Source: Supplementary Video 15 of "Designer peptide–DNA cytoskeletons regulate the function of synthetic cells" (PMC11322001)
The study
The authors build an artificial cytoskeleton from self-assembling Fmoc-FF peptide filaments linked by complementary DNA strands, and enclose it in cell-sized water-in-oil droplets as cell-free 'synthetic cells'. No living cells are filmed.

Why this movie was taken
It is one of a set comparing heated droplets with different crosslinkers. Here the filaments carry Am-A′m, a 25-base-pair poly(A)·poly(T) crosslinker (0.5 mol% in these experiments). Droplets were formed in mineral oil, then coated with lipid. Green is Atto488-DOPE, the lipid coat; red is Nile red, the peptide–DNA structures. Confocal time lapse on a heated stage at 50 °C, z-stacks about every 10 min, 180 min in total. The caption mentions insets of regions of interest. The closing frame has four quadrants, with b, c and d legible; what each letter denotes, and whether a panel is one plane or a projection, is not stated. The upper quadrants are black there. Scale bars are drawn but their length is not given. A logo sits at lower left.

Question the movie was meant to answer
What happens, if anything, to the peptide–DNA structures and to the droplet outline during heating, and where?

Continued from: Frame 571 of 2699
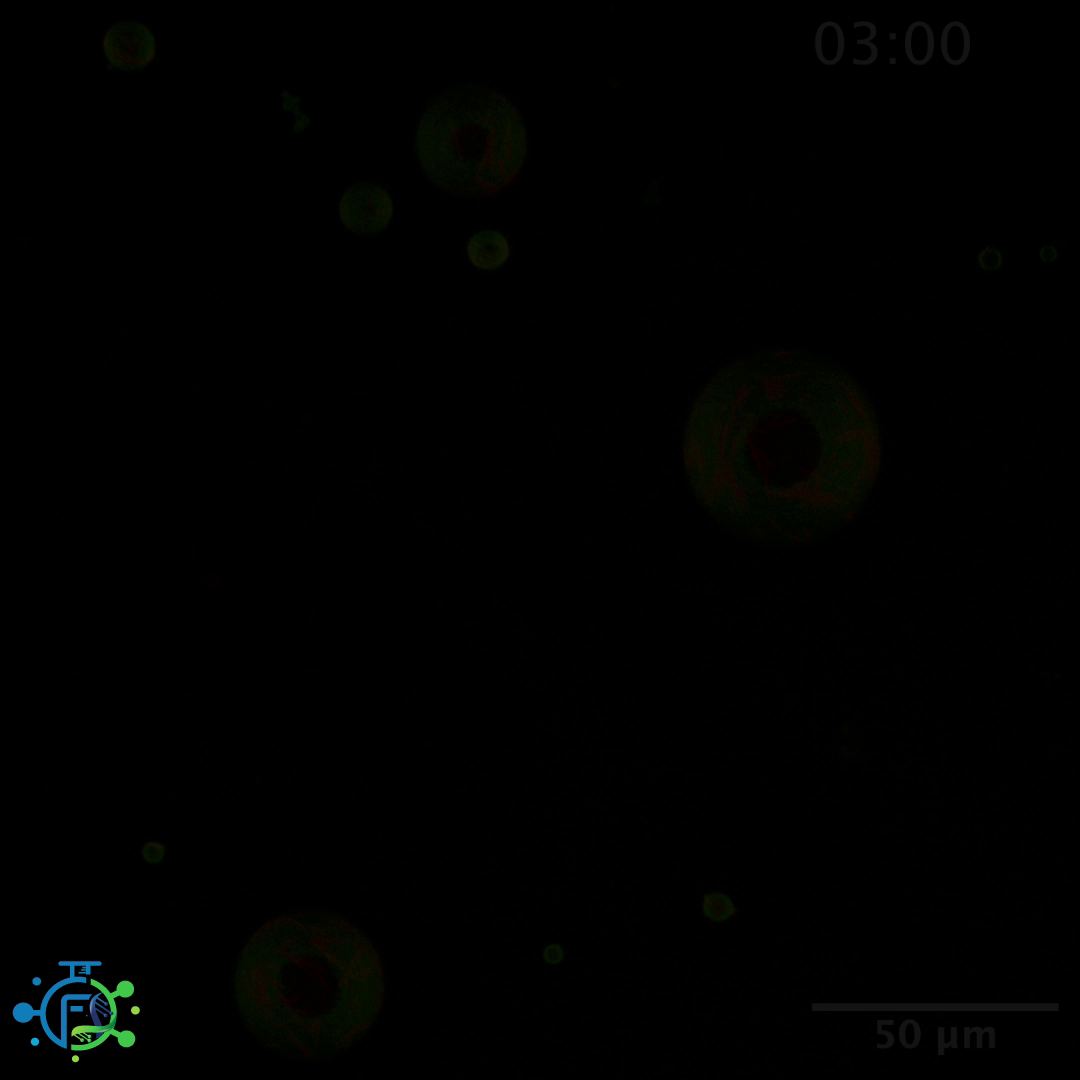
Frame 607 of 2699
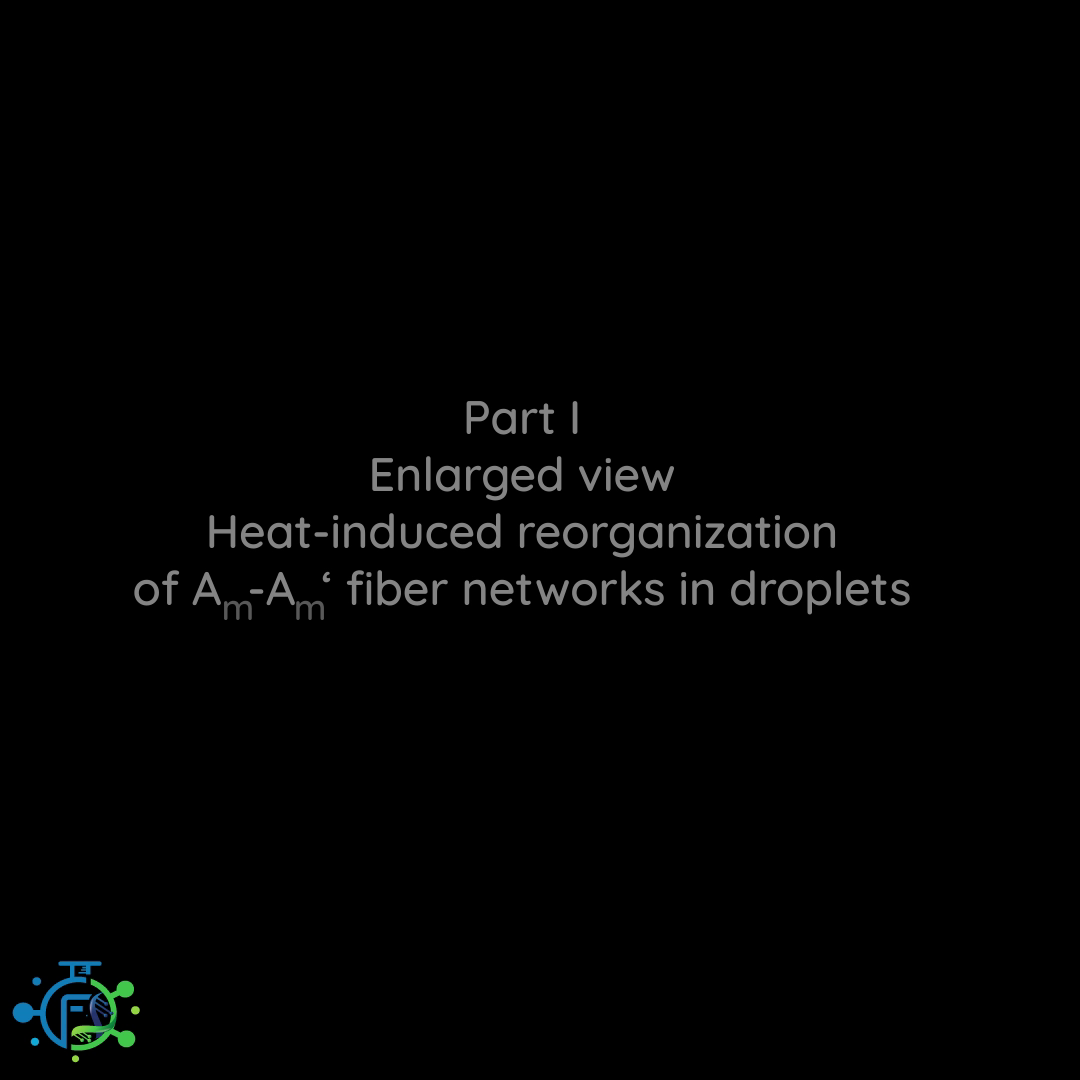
The synthetic cells are out of view again, so this interval shows no further change in the peptide–DNA network or the lipid outline. The three-hour overview has faded out and a card announces "Part I, Enlarged view". The coming close-ups probably replay some of the same droplets, in which case they add detail but not more heating time or an independent repeat.

A closer view could separate explanations left open so far. If a whole droplet rotates, its Nile red fibres should travel together and keep their spacing and angles. If weakened A·T crosslinks let filaments slide and re-pair, neighbouring fibres should shift relative to one another, merge or separate. Bleaching should dim fibres without moving them, whereas a focus shift should also alter the Atto488-DOPE ring around the dark centre. The slow ten-minute sampling would still hide individual bond exchanges.

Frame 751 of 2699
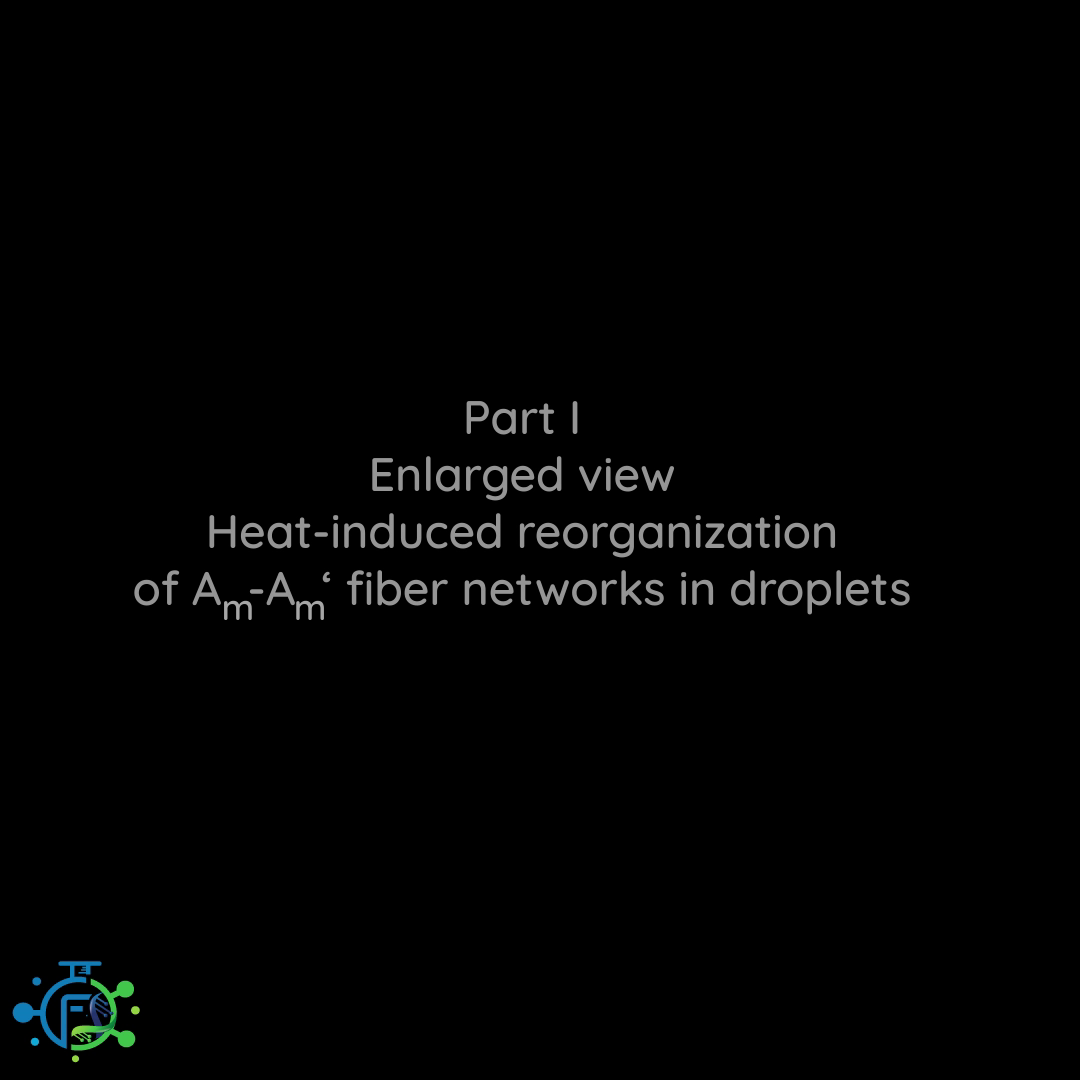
The synthetic cells stay out of view, with no Nile red or Atto488-DOPE signal while the "Part I, Enlarged view" card brightens and begins to fade. The interval therefore adds no heating time and no evidence about the peptide–DNA network or the lipid-coated outline. The card's word "reorganization" remains the authors' reading.

The overview carried a 50 µm bar, so droplet and fibre lengths can be compared directly. A bundle can probably deform a droplet only if it is about as long as the droplet is wide and stiff enough to resist buckling under interfacial tension. In actin-filled vesicles, likewise, small size favours a single stiff bundle and protrusions, while less rigid bundles bend around the membrane (PMC7680900). That would fit the visible points in the smallest droplets and the round outlines of the large ones.

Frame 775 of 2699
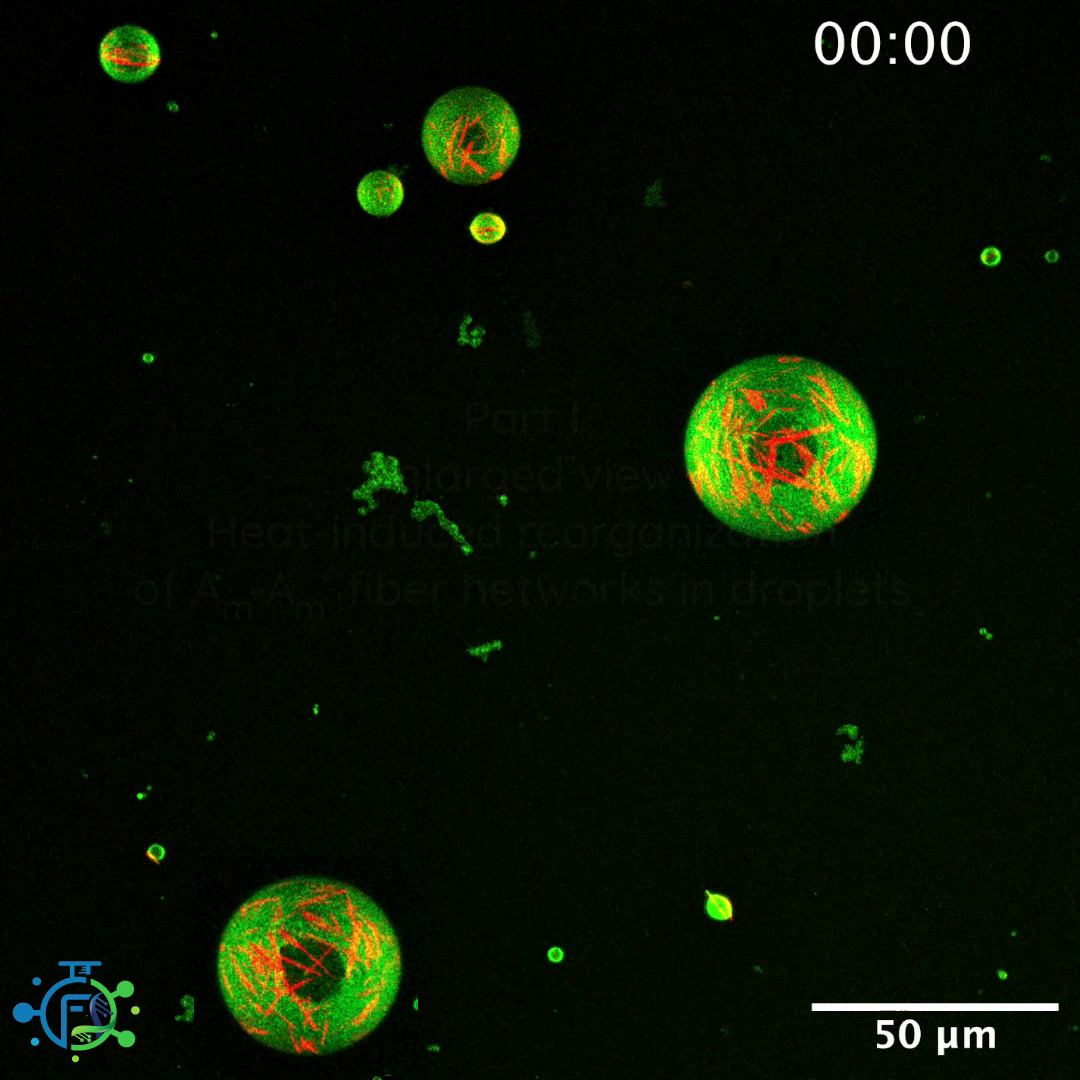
The synthetic cells are back at 00:00, the same droplets replayed, so this is the baseline again and not further heating. Nile red fibres fill the larger droplets, many seeming to follow the lipid coat, while others bridge the dark centres as an open, angular mesh. Those crossings give a useful reference for later sliding or merging, but crossing in the image does not prove that DNA joins the fibres there.

The labelled droplets have been pasted in at changed sizes here, so their widths are safer from the overview: about 42 µm for the largest, 32 µm for the one at the lower edge and 11 µm for the small one in the corner, with the lemon-shaped one about 8 µm tip to tip. The 11 µm droplet is spanned by a straight bundle yet is only slightly elongated, if at all. Length alone therefore does not make a sharp point; bundle thickness, and its stiffness against interfacial tension, probably matter too.

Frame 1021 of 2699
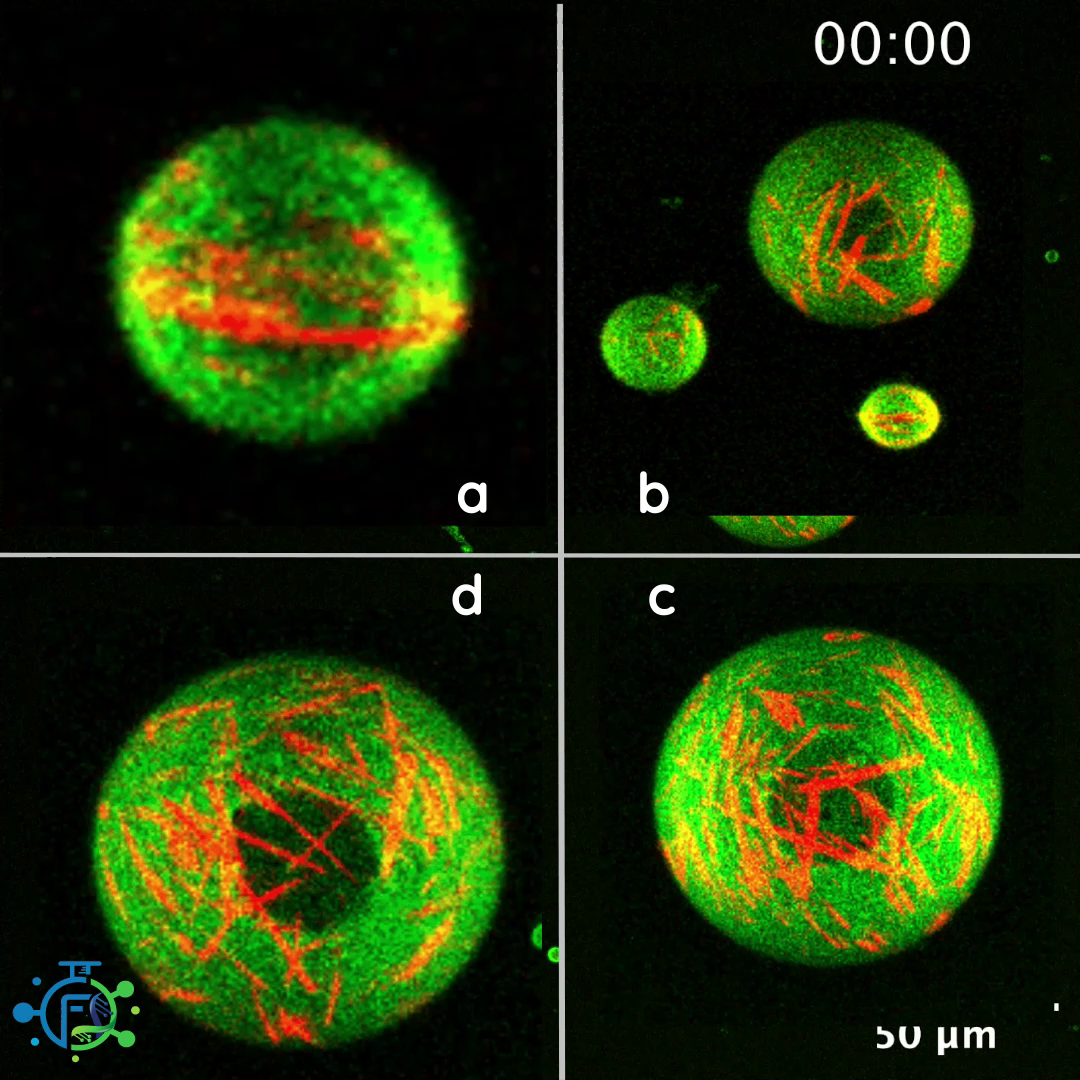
The artificial cytoskeleton has not changed: the clock stays at 00:00 while the droplets are enlarged, so this is the same baseline in finer detail.

In a, Nile red shows several roughly parallel fibres beside one dominant bundle that is gently bowed and meets the lipid coat at both sides. The droplet is only a few percent longer along that axis. Interfacial tension has probably bent the bundle, though a fibre lying along the curved coat would look similar. The smallest droplet in b is clearly longer along its fibres and slightly pointed at one end, so the balance there probably favours the fibres more.

In the large round droplets, fibres point many ways: c has a cluster radiating from one spot beside its angular mesh, and d has thin, straight fibres crossing its dark centre. Their pushes would largely cancel. The insets are magnified differently, so the 50 µm bar and direct comparison of bundle thickness do not apply.

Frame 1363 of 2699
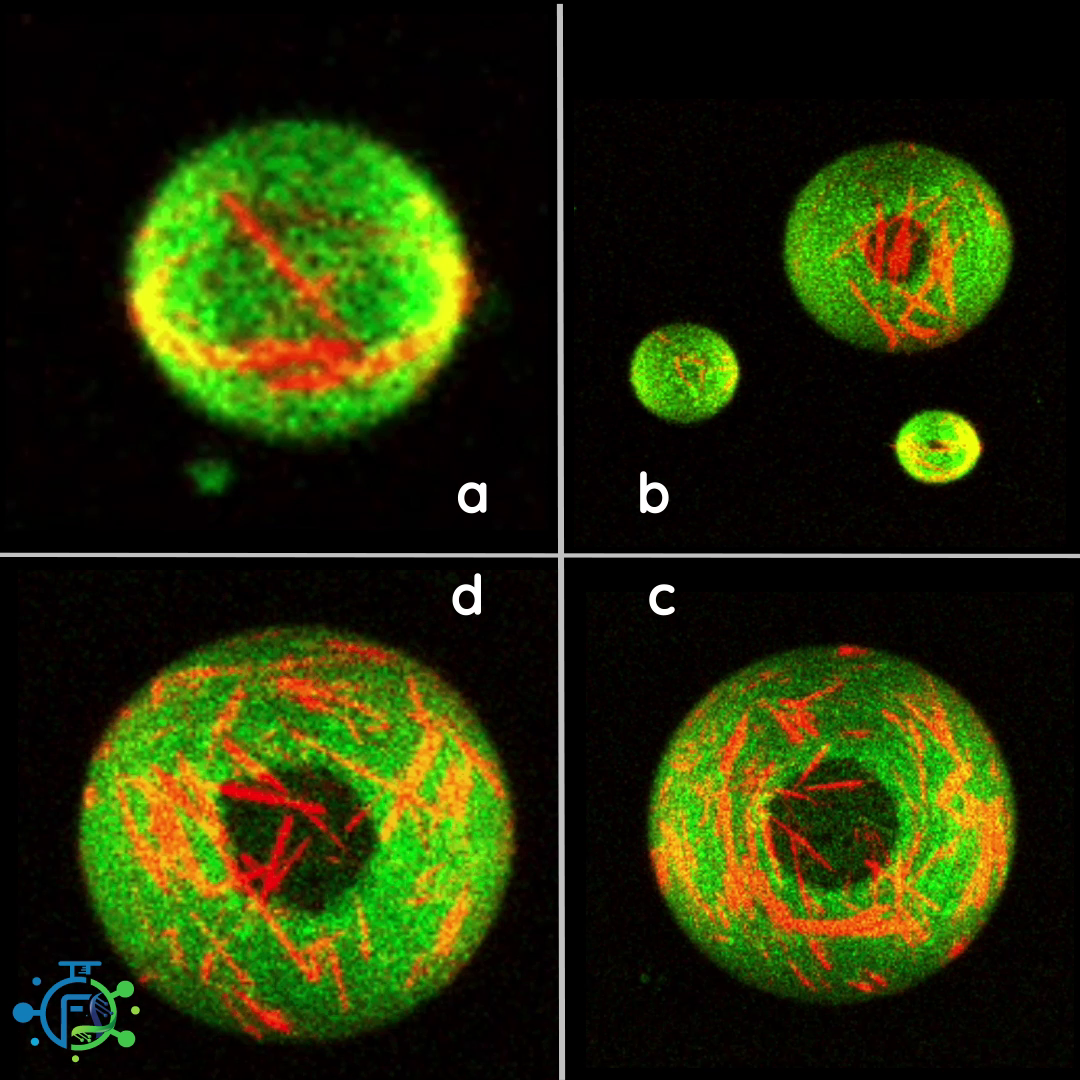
The artificial cytoskeleton rearranges unevenly, with stretches of it moving while others hold. The clock stuck at 00:00 and then vanished, but the fibre patterns match the overview stack by stack, so eleven new images bring this view to 01:50.

In c, the central mesh opens and its thick lower bundle shifts outward, while the clump near the top hardly moves. Rotation of the whole droplet would carry both, so local sliding or release fits better; A·T duplexes opening and re-pairing could allow it, as could bundles that were never firmly joined. In b's large droplet, separate fibres collect as a roughly parallel group at the centre. d changes less, mainly where fibres cross its middle.

In a, the bowed bundle comes to hug the lipid coat, but it tilts and swings back, and a straight fibre appears across it, so tumbling is likely too. The smallest droplet rounds gradually while a fine Nile red spike appears on one side, beyond the lipid outline. A fibre end has probably pushed through the coat there, so its bundle no longer has to stretch the whole droplet.

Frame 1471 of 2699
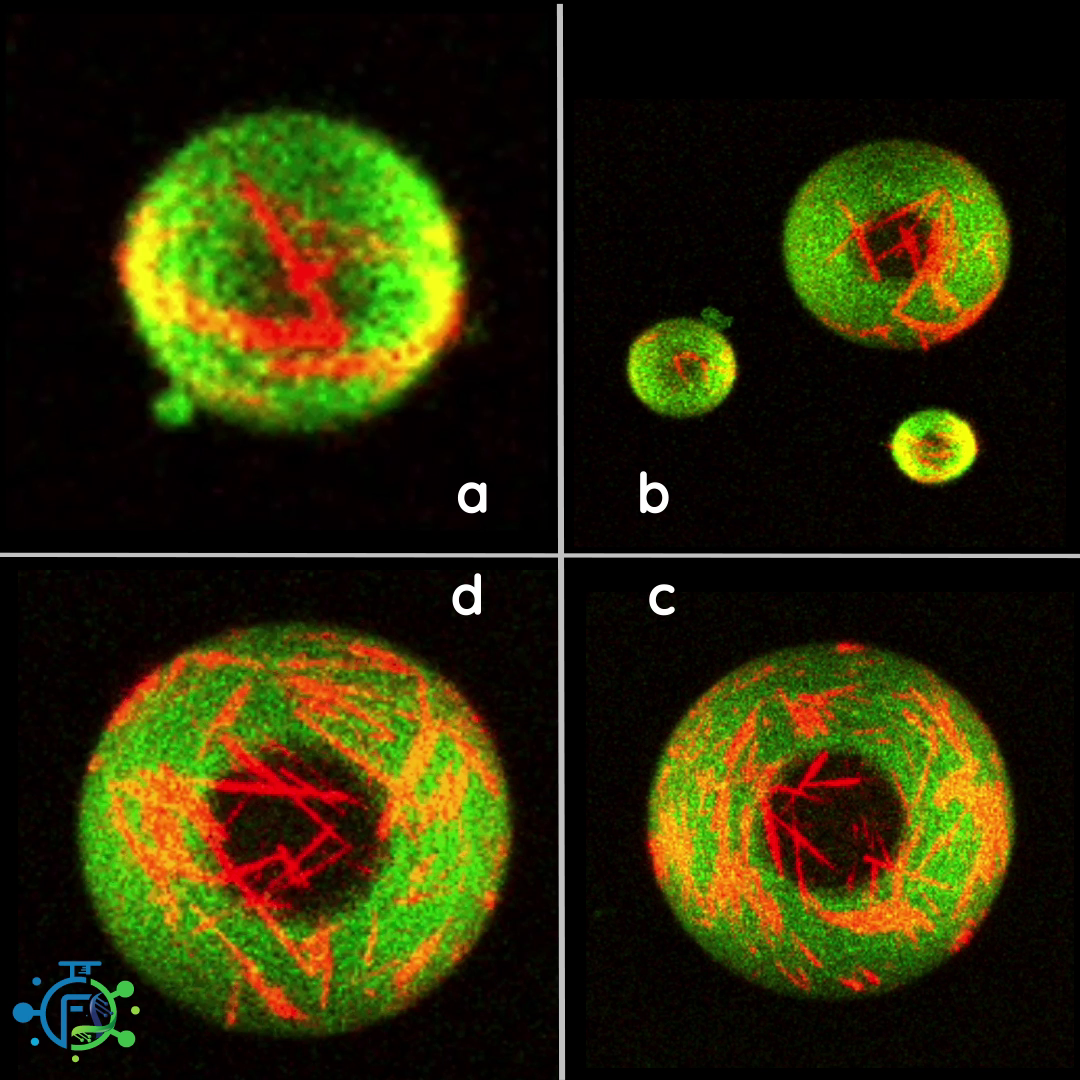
The artificial cytoskeleton keeps shifting in the smaller droplets while the larger ones nearly hold their layout, from 01:50 to 02:20 by matching the overview. In b's large droplet, the parallel fibres at the centre give way to an open, angular frame, so that grouping was transient and not lasting bundling. In a, the straight fibre's lower end comes to meet the upper strand of the bowed bundle, whose two strands now look more separate. Fibres sliding and re-pairing through weakened A·T crosslinks would fit, but a tilt could merely superimpose them, so a new DNA junction is not shown.

In c, the clump near the top and the fan of fibres persist, and d keeps its main interface bundles.

The dark centres of b, c and d widen, shrink and widen again together, pointing to a shared focus change. When they narrow, c's original mesh does not return, so focus alone does not explain its opening. The smallest droplet stays nearly round with its fine point, so its shape has not visibly progressed.

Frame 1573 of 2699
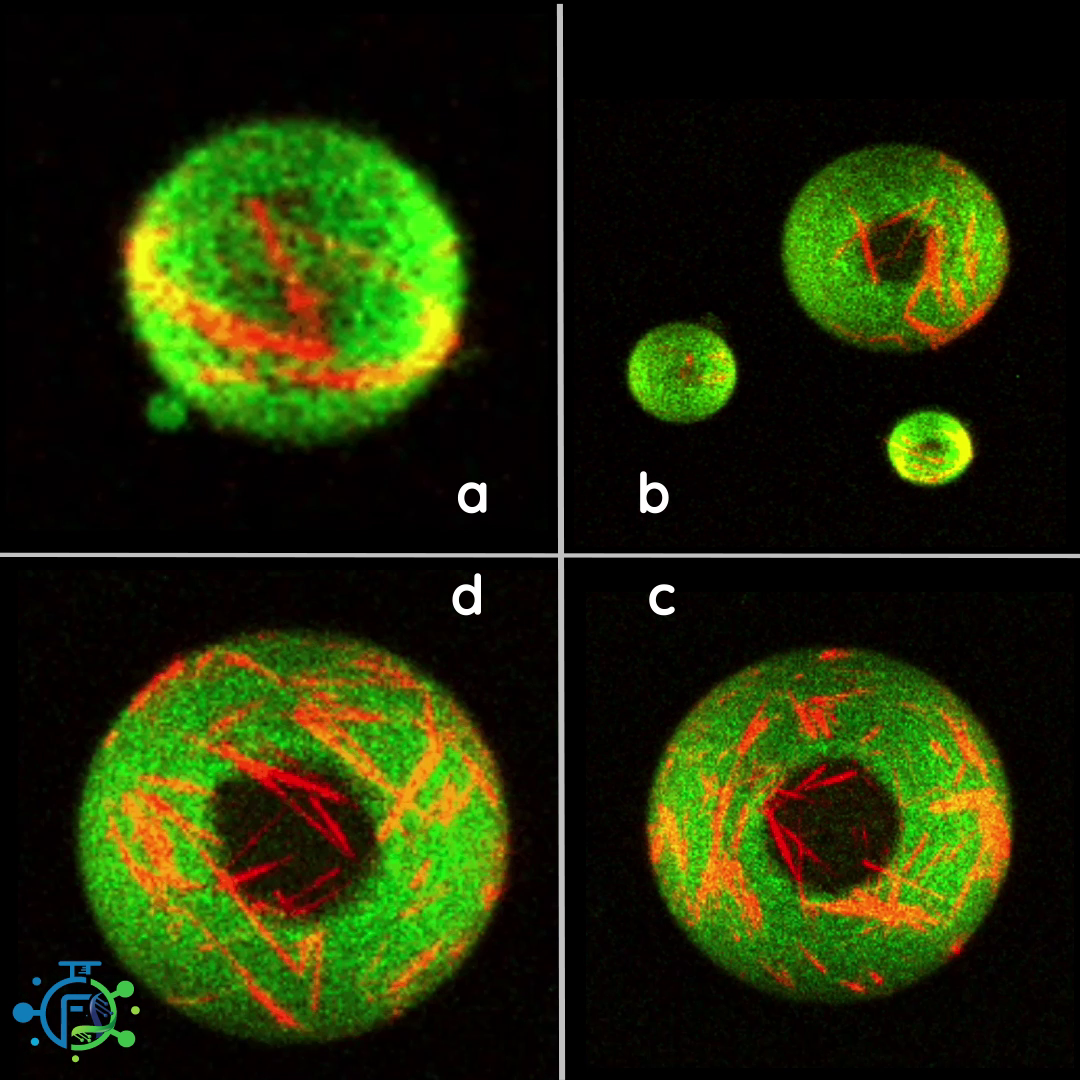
The artificial cytoskeleton mostly holds its arrangement now, with only small shifts up to 03:00, the last stack. In a, the straight fibre and the upper strand stay joined end to end over several successive images and tilt slightly the same way, keeping about the same angle. A chance overlap is therefore less likely than it seemed. They may be held by DNA pairing or entanglement, though slow rotation of the whole droplet would also carry them together. The lower strand closes up to them and then partly separates again, so no lasting merger is shown.

In c, the clump near the top and the fan at the centre persist. In d and in b's large droplet, the fibres flanking the dark centre remain while short ones within it fade. A focus shift probably explains much of this, since lipid fills in the dark centres as well. Surviving contacts and the lipid coat probably hold the rest.

The large droplets stay round. The smallest one's fine Nile red spike is still there, pointing outward from its coat, so the fibre end has not been drawn back in.

